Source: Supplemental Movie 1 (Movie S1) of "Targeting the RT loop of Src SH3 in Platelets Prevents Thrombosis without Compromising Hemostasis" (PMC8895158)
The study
The authors test DCDBS84, a small molecule selected to bind the SH3 domain of the kinase Src, for its effects on platelets. In living, anaesthetised mice they injure the wall of a cremaster muscle arteriole with a laser and film the vessel, comparing DCDBS84, the integrin αIIbβ3 blocker integrilin, and solvent alone.

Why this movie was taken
It is the solvent (DMSO) control of that comparison. Single view of one arteriole by intravital microscopy, with fluorescence overlaid on a greyscale image of the tissue. Green: Alexa Fluor 488 anti-CD41 antibody, marking platelets. Red: Alexa Fluor 647 anti-CD62P (P-selectin) antibody, marking activated platelets. Yellow is where green and red overlap. The colour bars at right give the displayed intensity ranges. The printed clock runs from 0 to about 4 min 39 s over 400 frames, about 0.7 s apart. Scale bar 10 µm.

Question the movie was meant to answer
In a control mouse, do platelets and activated platelets gather at the laser injury site, and if so where, when, and how does the signal change over time?

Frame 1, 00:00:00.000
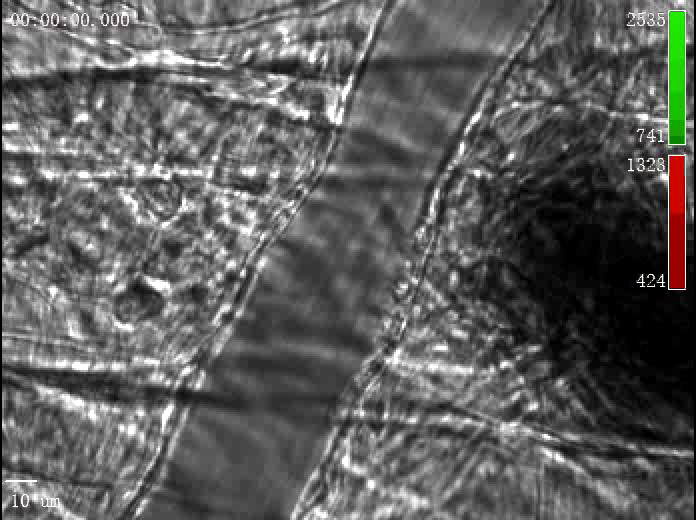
The system is a living arteriole, roughly 40 µm across, running between the fibres of the cremaster muscle. Its endothelium, wrapped in smooth muscle, normally keeps platelets quiescent by releasing nitric oxide and prostacyclin and by covering the collagen beneath. Laser injury breaks that restraint. In other studies of this model, thrombin made at the injury is a main driver of platelet activation. Activated αIIbβ3 then binds fibrinogen and links platelets together, while Src bound to the β3 tail carries signals inward that support spreading and clot stability.

Anti-CD41 recognises the αIIb subunit and so reports platelets whether resting or activated. P-selectin sits inside α-granules until secretion, so anti-CD62P reports platelets that have degranulated, though stimulated endothelium can also expose it. With solvent alone, this mouse should show the response with Src and αIIbβ3 unblocked.

For now no thrombus is detectable: the lumen is open and neither marker rises above its display floor. Single labelled platelets are probably too dim or too fast to register. One stretch of wall looks granular and uneven, with mottled lumen beside it. That could be the laser target or an injury just made, but this frame alone cannot distinguish either from normal wall texture.

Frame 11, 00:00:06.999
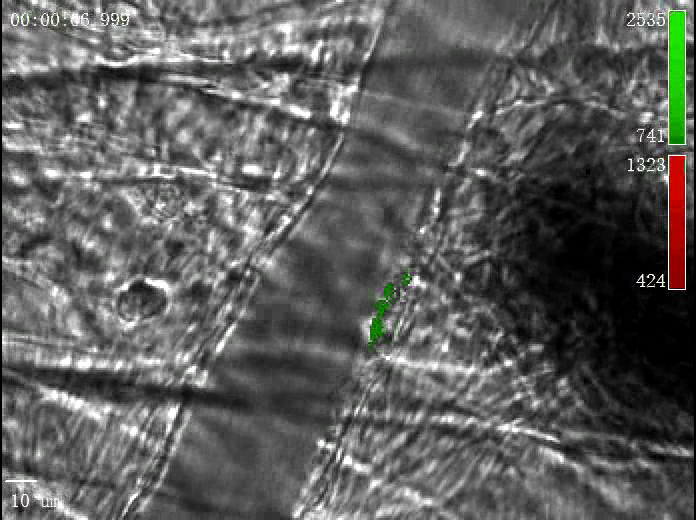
Platelets are now sticking to one wall of the arteriole faster than flow removes them, so the first layer of a thrombus is forming. CD41 rises above its display floor as a few specks at about 3.5 s, becomes two separate clusters by 5.6 s, and by 7 s is a nearly continuous strip about 25–30 µm long and only a few µm thick. The strip lies along the granular stretch of wall noted earlier, which supports that stretch as the injury site. Growth from separate spots suggests several adhesion points that fill in by recruiting more platelets, probably through GPIb and collagen receptors or local thrombin, with αIIbβ3 then holding platelets together.

Unlabelled granular material separates part of the strip from the wall outline, possibly swollen, damaged endothelium. P-selectin stays below its floor: these platelets have adhered without detectable α-granule secretion, although weak exposure could be missed. The lumen remains wide open.

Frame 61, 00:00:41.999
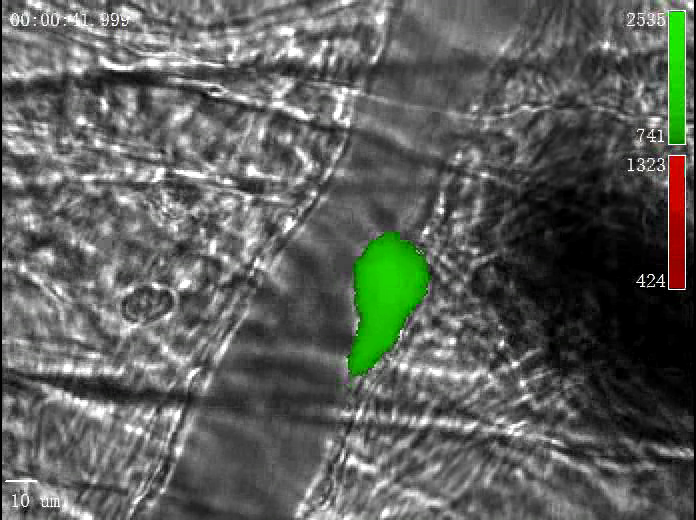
Platelets are now accumulating on platelets already attached, turning the thin wall layer into a compact thrombus. The CD41-positive strip is continuous by about 9 s, then thickens steadily, its area growing about fifteenfold between 7 and 42 s. By 42 s it is about 45–50 µm long and up to 24 µm wide, spanning roughly half the lumen, and its brighter centre fits stacked platelets. A focus shift at 42 s may add slightly to its apparent size.

From about 24 s growth is uneven: one end swells into a rounded head while the other tapers along the wall. Flow probably shapes this, with platelets caught mainly at the upstream face, but flow direction is not visible here. The head now covers part of the unlabelled gap at the wall, through filling or simple overlap.

P-selectin remains undetected, so αIIbβ3–fibrinogen bridging, probably supported by ADP and thromboxane, can build this mass before detectable α-granule secretion. Growth outpaces any loss, and no large piece is seen breaking away.

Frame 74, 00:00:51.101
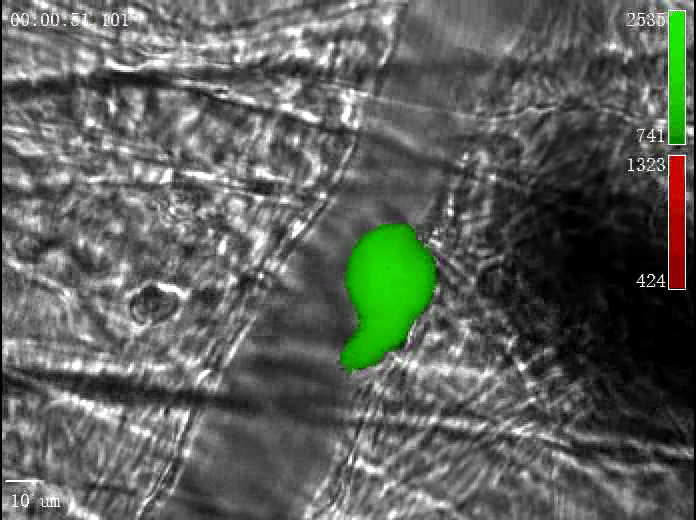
The thrombus is still gaining platelets, but now by widening rather than lengthening. The CD41-positive head grows from about 24 to nearly 29 µm across and becomes rounder, while total length hardly changes. It occupies roughly half the lumen, and the remaining channel is still open. Fresh platelets are probably being caught at the luminal surface, where ADP and thromboxane from platelets beneath can activate αIIbβ3. The fixed length suggests adhesion is not spreading to new wall.

From about 46 s the narrow end departs from the wall line: its tip points into the lumen, and a waist separates it from the head. This persists as the tissue shifts back and forth, so it is probably a real change. Flow may be bending loosely packed platelets, or platelets may have been lost next to the wall and added on the luminal side. No fragment is seen leaving.

P-selectin stays undetected even in this larger mass, so α-granule secretion still lags accumulation.

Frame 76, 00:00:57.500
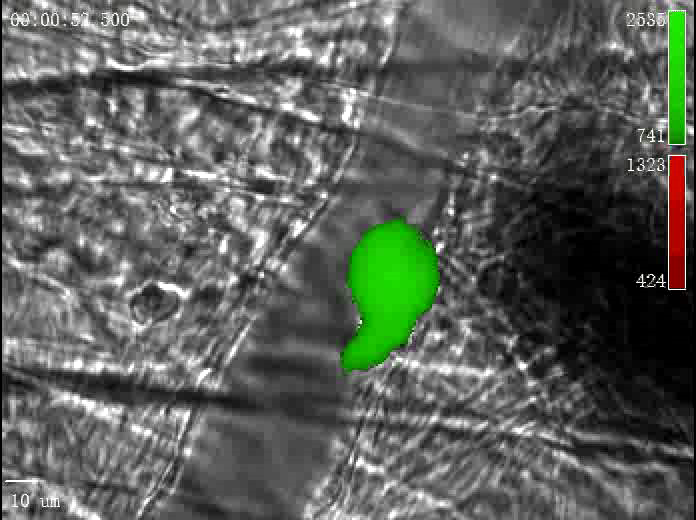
The thrombus is still gaining platelets, with no sign of a pause. The printed clock reads 52.5 s, not 57.5 s, so only about 1.4 s has passed, yet the CD41-positive area rises by about 5%. That is more than the preceding growth would add in so short a time, so slightly sharper focus may contribute. The head is about 28–30 µm across, and the waist and lumen-directed tip persist. A blank frame at 51.8 s loses the tissue image as well as CD41, so it does not mean that platelets detached.

The intact mass after that gap indicates that platelet–platelet contacts are withstanding flow, probably through αIIbβ3 bridging, and nothing visibly breaks away. P-selectin is still undetected, so secretion continues to lag accumulation, and the channel beside the thrombus remains open.

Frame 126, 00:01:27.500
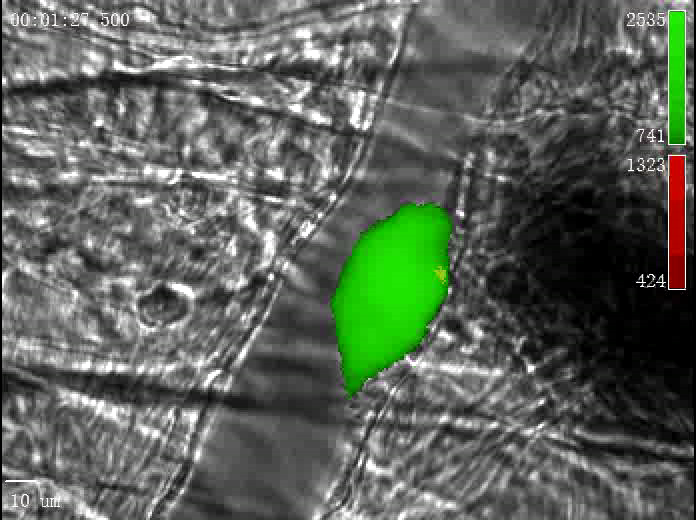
The thrombus has grown to its largest size, and the first α-granule secretion now becomes detectable. The CD41-positive area rises without pause from about 1,020 to 1,600 µm² by about 71 s, stays there until about 84 s, then begins to fall slightly. Over this rise the mass widens from about 30 to 36 µm, leaving a channel of only about a quarter of the lumen, before narrowing to about 33–34 µm. It lengthens along the wall at both ends, from about 52 to more than 60 µm, and platelets fill the waist, making a spindle that probably disturbs flow less. Recruitment and loss are therefore roughly matched from about 71 s.

P-selectin flickers above its floor at the wall-facing edge at about 80 s and persists from about 83 s, a few µm across. It lies at the head end of the strip where platelets first adhered. In other studies of this injury, uneven thrombin explains why only part of a thrombus secretes its granules [PMC13004377], and this position near the wall fits. Overlapping stimulated endothelium remains possible. Most of the mass still shows no detectable secretion.

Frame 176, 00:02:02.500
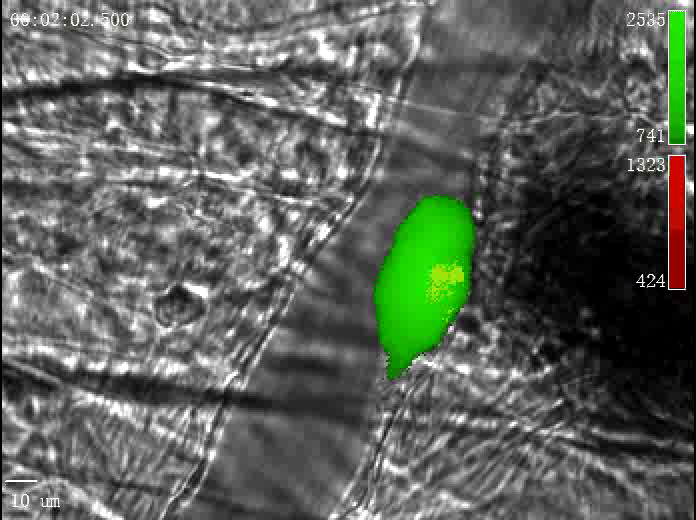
The thrombus has passed its largest size so far and is slimming while its activated region expands. The CD41-positive mass narrows gradually by about 15% as its length changes little, so the open channel widens. Shell platelets may be leaving faster than they arrive, or the clot may be contracting through platelet actomyosin pulling on αIIbβ3–fibrin(ogen) links. The far end thins to a short tail by about 116 s, and faint CD41 specks appear beyond it at about 111–116 s. These favour some shedding and hint that flow runs toward that end, but no large fragment leaves.

P-selectin changes little until about 99 s, then spreads along the wall-facing edge and inward, reaching a patch roughly 10–12 µm across. More platelets are therefore probably degranulating around the original site, strengthening the case for a thrombin-driven core, although endothelium could contribute. Most of the mass remains below detection, so activation is deepening locally even as total platelet signal recedes.

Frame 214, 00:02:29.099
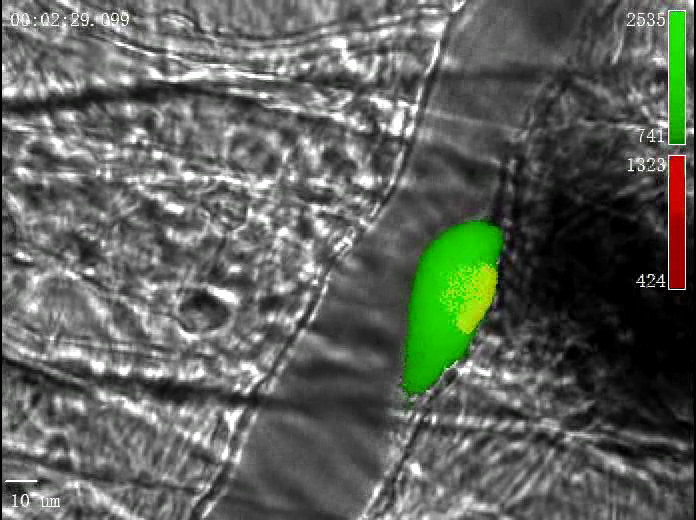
Platelet activation is now spreading through the wall side of the thrombus while the mass itself gains no platelets overall. The P-selectin-positive region grows from about 11 to roughly 20 µm along the wall and extends further into the mass, with its strongest, most continuous signal against the injured wall. This graded pattern fits α-granule secretion driven by thrombin made at the injury and retained among tightly packed platelets, where flow washes it out poorly. Slow antibody entry into that core could delay the signal, and stimulated endothelium could still add to it. At about 140 s the patch briefly sits further inward, probably because tissue motion changed the optical section.

The CD41-positive mass stays about 60 µm long and slims slightly, leaving the channel open. Its narrow end draws out into a thin tail at about 140 s, then shortens and blunts, with specks just beyond it. This supports minor shedding from the loosely activated shell, with contraction still possible. No large fragment leaves.

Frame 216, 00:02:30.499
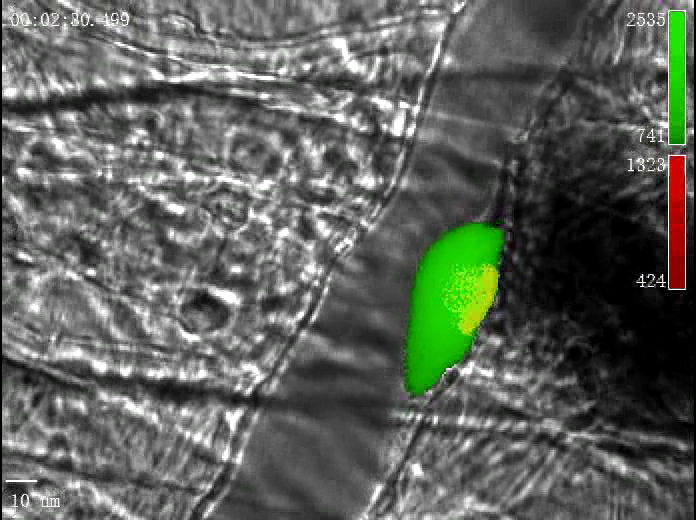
The thrombus holds steady over these 1.4 s, too short a time to separate continued slow shedding or contraction from a stable mass. The CD41-positive platelets keep their length of about 60 µm and their hold on the injured wall, and the lumen beside them stays open. The few dim specks at the narrow end are no longer visible, but a change that small could be signal crossing the display floor or a slight tissue shift, so it adds little to the case for platelet loss.

P-selectin still covers roughly 20 µm along the wall, nearly continuous against the injury and speckled toward the lumen. The speckled part flickers because its signal lies near the display floor, so the inner edge probably marks a gradient of exposed P-selectin, not a sharp boundary between secreting and non-secreting platelets. That the pattern persists argues that the activated region is anchored in the thrombus, as expected for a wall-side core.

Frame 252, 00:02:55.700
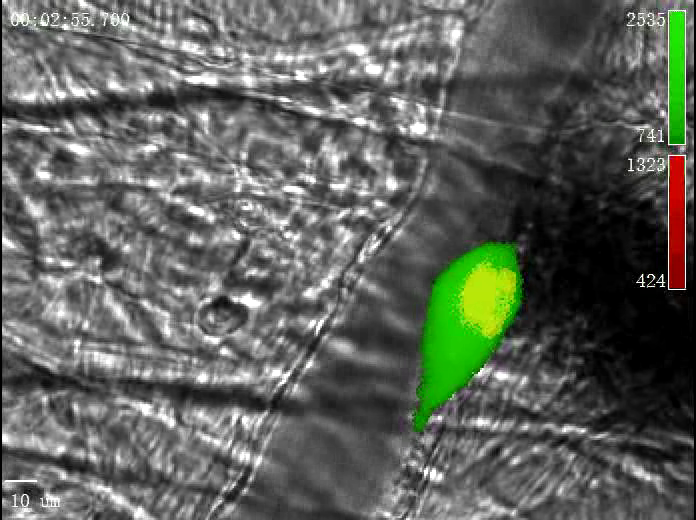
Platelet activation in the thrombus is consolidating, while the platelet mass is drawn out toward its narrow end without clear net growth. Relative to the wall, the CD41-positive rounded head retreats by about 5 µm as the far end stretches by about 10 µm into a thin tail, with specks beyond it at about 167 s. Flow probably pushes and stretches loosely held shell platelets, strips some from the head and sheds a few, but no large fragment leaves and the channel stays open.

The P-selectin patch does not retreat with the head, so degranulated platelets appear more firmly held than those beyond them. Speckled on its luminal side at 150 s, it fills in by about 158 s, then broadens toward the wall after about 167 s into a nearly solid region roughly 18 by 25 µm. More P-selectin per area fits continued α-granule secretion around retained thrombin, although a focus shift near 159 s also changes the picture.

After that shift, a thin rim of platelets without detectable P-selectin lies along part of the wall side, so my earlier description of activation strongest at the wall depended partly on the optical section. Signal within the mass makes degranulated platelets a likelier main source than endothelium.

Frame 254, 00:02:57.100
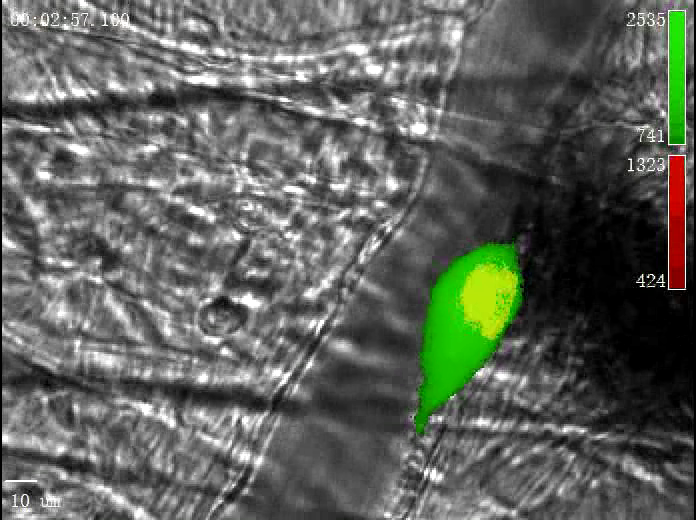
The thrombus holds steady over these 1.4 s, too short a time to tell slow shedding or contraction from a stable mass. The CD41-positive platelets keep their teardrop shape and their place on the injured wall, and the channel beside them stays open. The tail looks slightly thinner and about 1 µm longer, but a change that small is within tissue motion and display-floor flicker. Its platelets are still tethered, probably through αIIbβ3–fibrinogen bridges, and no fragment leaves.

P-selectin still fills roughly 18 by 25 µm within the thicker end, so degranulated platelets are staying put within the mass. The tissue blurs briefly at 2 min 56.4 s, yet this patch barely changes. That modestly favours real secretion over focus as the cause of the recent filling-in, although the shift near 159 s may have been larger or in another direction. The tail still shows no detectable P-selectin, consistent with less activated platelets there.

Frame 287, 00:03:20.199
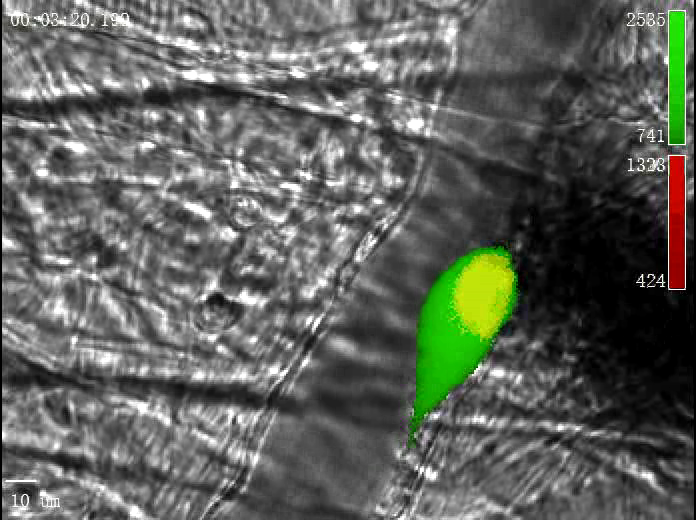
Activated platelets are taking up more of the thrombus while its total platelet area slips by about 5%. The P-selectin patch grows from about 18 by 24 µm to 21 by 27 µm, mostly by 3 min 9 s, and keeps its larger size despite tissue motion. It extends toward the rounded head and the wall, largely covering the thin P-selectin-free rim noted earlier. The head end itself also retreats by about 2 µm, so the margin between patch and head narrows from both sides. More platelets there have probably passed the threshold for α-granule secretion, driven by retained thrombin, although continuing antibody entry or a small focus change could contribute.

The CD41-positive teardrop keeps a broad luminal shell and a narrow end without detectable P-selectin. This matches the core-and-shell organisation described in other studies, with flow probably diluting agonists near the lumen. The tail shortens, then draws out again to a fine point, suggesting a few loosely held platelets that flow stretches or removes. No large fragment leaves, and the channel stays open, so loss now only slightly exceeds gain.

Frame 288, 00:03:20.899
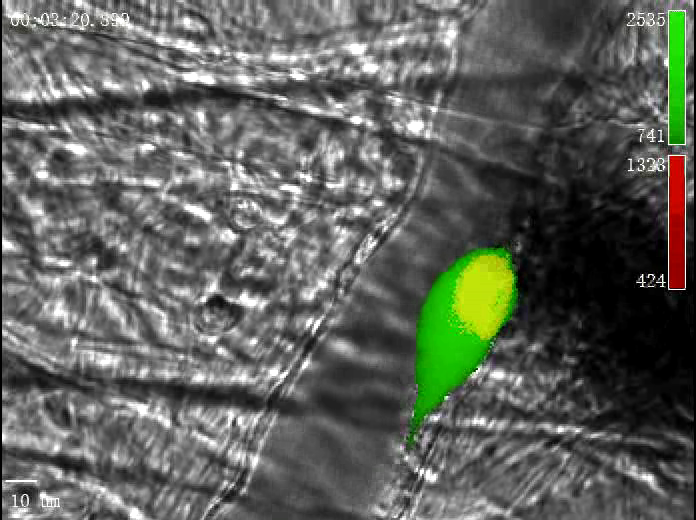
The thrombus did not visibly change over these 0.7 s, a single frame interval and too short to reveal slow secretion, shedding or contraction. The CD41-positive platelets keep their teardrop shape, about 65 µm long, and their place on the injured wall, with the channel beside them open. The thin tail differs only at its margin, no more than display-floor flicker, so its platelets remain tethered and no fragment leaves.

P-selectin still fills roughly 21 by 27 µm of the thicker end, and only its speckled inner edge, where signal lies near the display floor, flickers. The degranulated platelets are therefore staying put within the mass, as expected if αIIbβ3–fibrin(ogen) bridges, and probably some fibrin, hold the core together. The luminal shell and tail still show no detectable P-selectin, so the separation between activated core and less activated shell persists.

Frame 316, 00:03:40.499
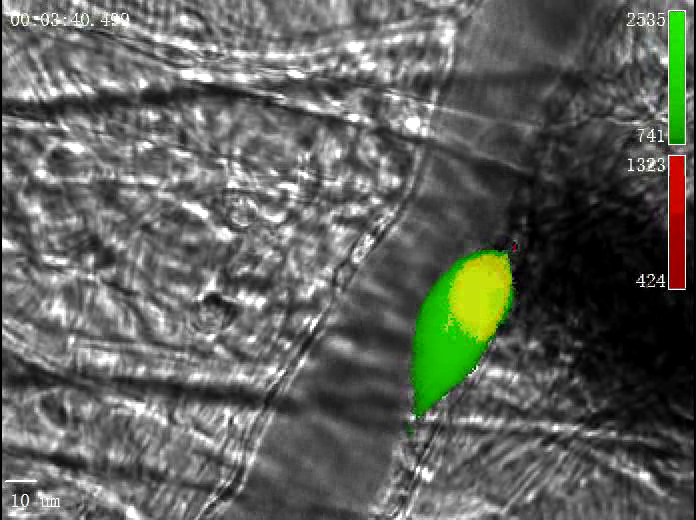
The thrombus has entered a near-steady state: its platelet body and activated core are held in place while the weakly attached tail recedes. The CD41-positive tail breaks up by about 3 min 24 s and does not re-form as a continuous strand, shortening the connected mass from about 65 to 58 µm, while the body keeps its width and the channel stays open. Flow probably removed some loosely bridged platelets, although thinning below the display floor would look similar. A small CD41 speck stays just beyond the tip, so at least some specks I read as shedding are probably platelets still attached near the wall.

P-selectin spreads only slightly at its luminal edge, suggesting that secretion is slowing as platelets exposed to enough thrombin have already degranulated. The broad shell remains below detection. A tiny P-selectin speck without CD41 appears beside the head at the wall; it could be stimulated endothelium, but may be threshold noise.

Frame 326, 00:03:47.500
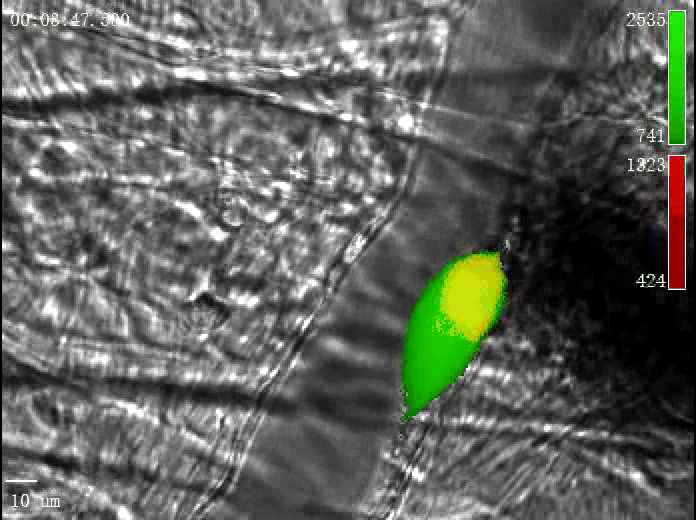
The thrombus remains in near-steady state over these 7 s, with platelet gain and loss too small to detect. The CD41-positive body stays about 60 µm long and moves with the wall as the tissue shifts, so it is still firmly anchored, and the channel beside it stays open. The tail does not regrow: only faint specks flicker beyond the tip, and no fragment leaves. A blank frame at 3 min 41 s loses tissue and platelets alike, so it carries no biology.

P-selectin still fills the wall-side head, and its speckled luminal edge advances by no more than 1–2 µm, within threshold flicker. This fits α-granule secretion that has slowed, with degranulated platelets held in the core while the shell stays below detection.

At about 3 min 42 s, P-selectin briefly lines the head without CD41, then overlaps it again by the next frame. Because the whole patch jumps about 2.5 µm against CD41 and returns, this is probably movement between the two channels' exposures, not new endothelial exposure. P-selectin without CD41 shows faintly at the head's corner again near 3 min 45 s and is gone by the end, so a source there, platelet or endothelial, sits at the display floor and remains undecided.

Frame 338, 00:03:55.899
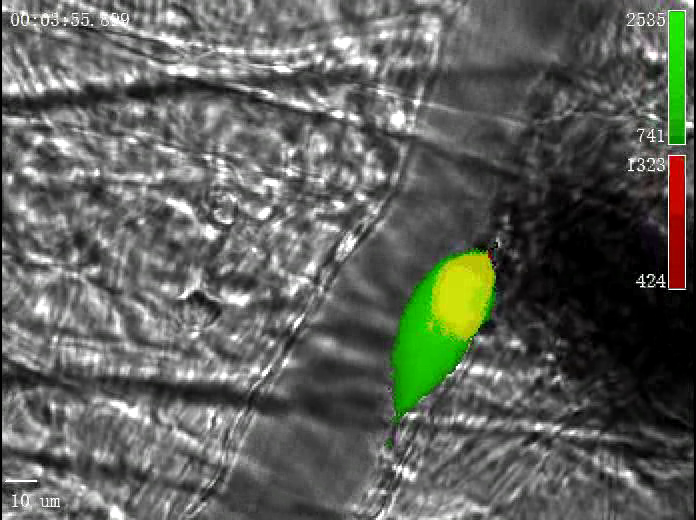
The thrombus remains in near-steady state, its platelet gain and loss roughly balanced. The CD41-positive body stays about 60 µm long, moves with the wall as the tissue shifts, and leaves the channel open. Just beyond the narrow end, faint CD41 reappears along the wall without rebuilding a continuous tail. This fits a few platelets still attached there and held near the display floor, not a fragment leaving.

P-selectin edges toward the head's wall-side corner while its luminal boundary stays put, so any remaining secretion seems confined to the injured side, where retained thrombin is probably highest. A small P-selectin spot without CD41 appears at that corner by about 3 min 50 s and now persists through the tissue shifts, instead of flickering on and off as before. Stimulated endothelium is therefore possible. Degranulated platelets at a thin edge, with CD41 below its higher display floor, or slight channel misalignment could look the same.

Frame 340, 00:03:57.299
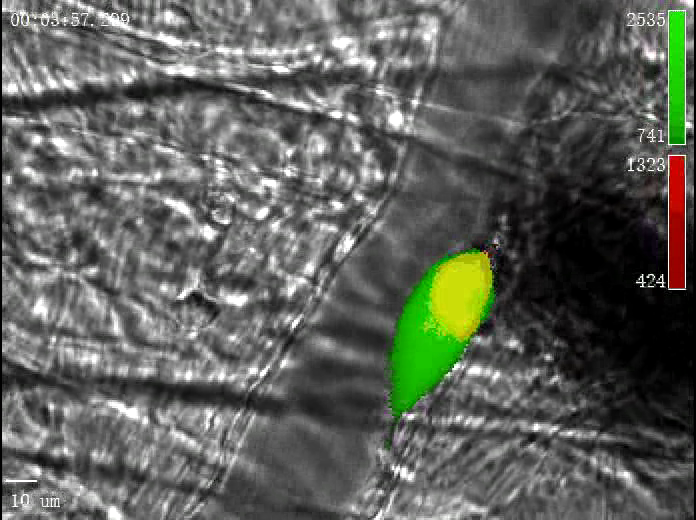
The thrombus did not visibly change over these 1.4 s, too short a time to reveal slow secretion, contraction or platelet loss. The CD41-positive body shifts by about 1 µm together with the surrounding tissue and keeps its shape, so its platelets remain anchored to the injured wall, and the channel beside them stays open. The faint CD41 specks beyond the narrow end also stay near the wall and do not travel downstream, which modestly supports attached platelets there over a fragment leaving.

P-selectin keeps its extent in the wall-side head, so the degranulated platelets are staying put, and only its speckled luminal edge flickers. The tiny P-selectin signal without CD41 at the head's corner persists but breaks into dimmer specks near the display floor. That persistence makes pure noise less likely, yet it still cannot separate stimulated endothelium from a thin edge of degranulated platelets or slight channel misalignment.

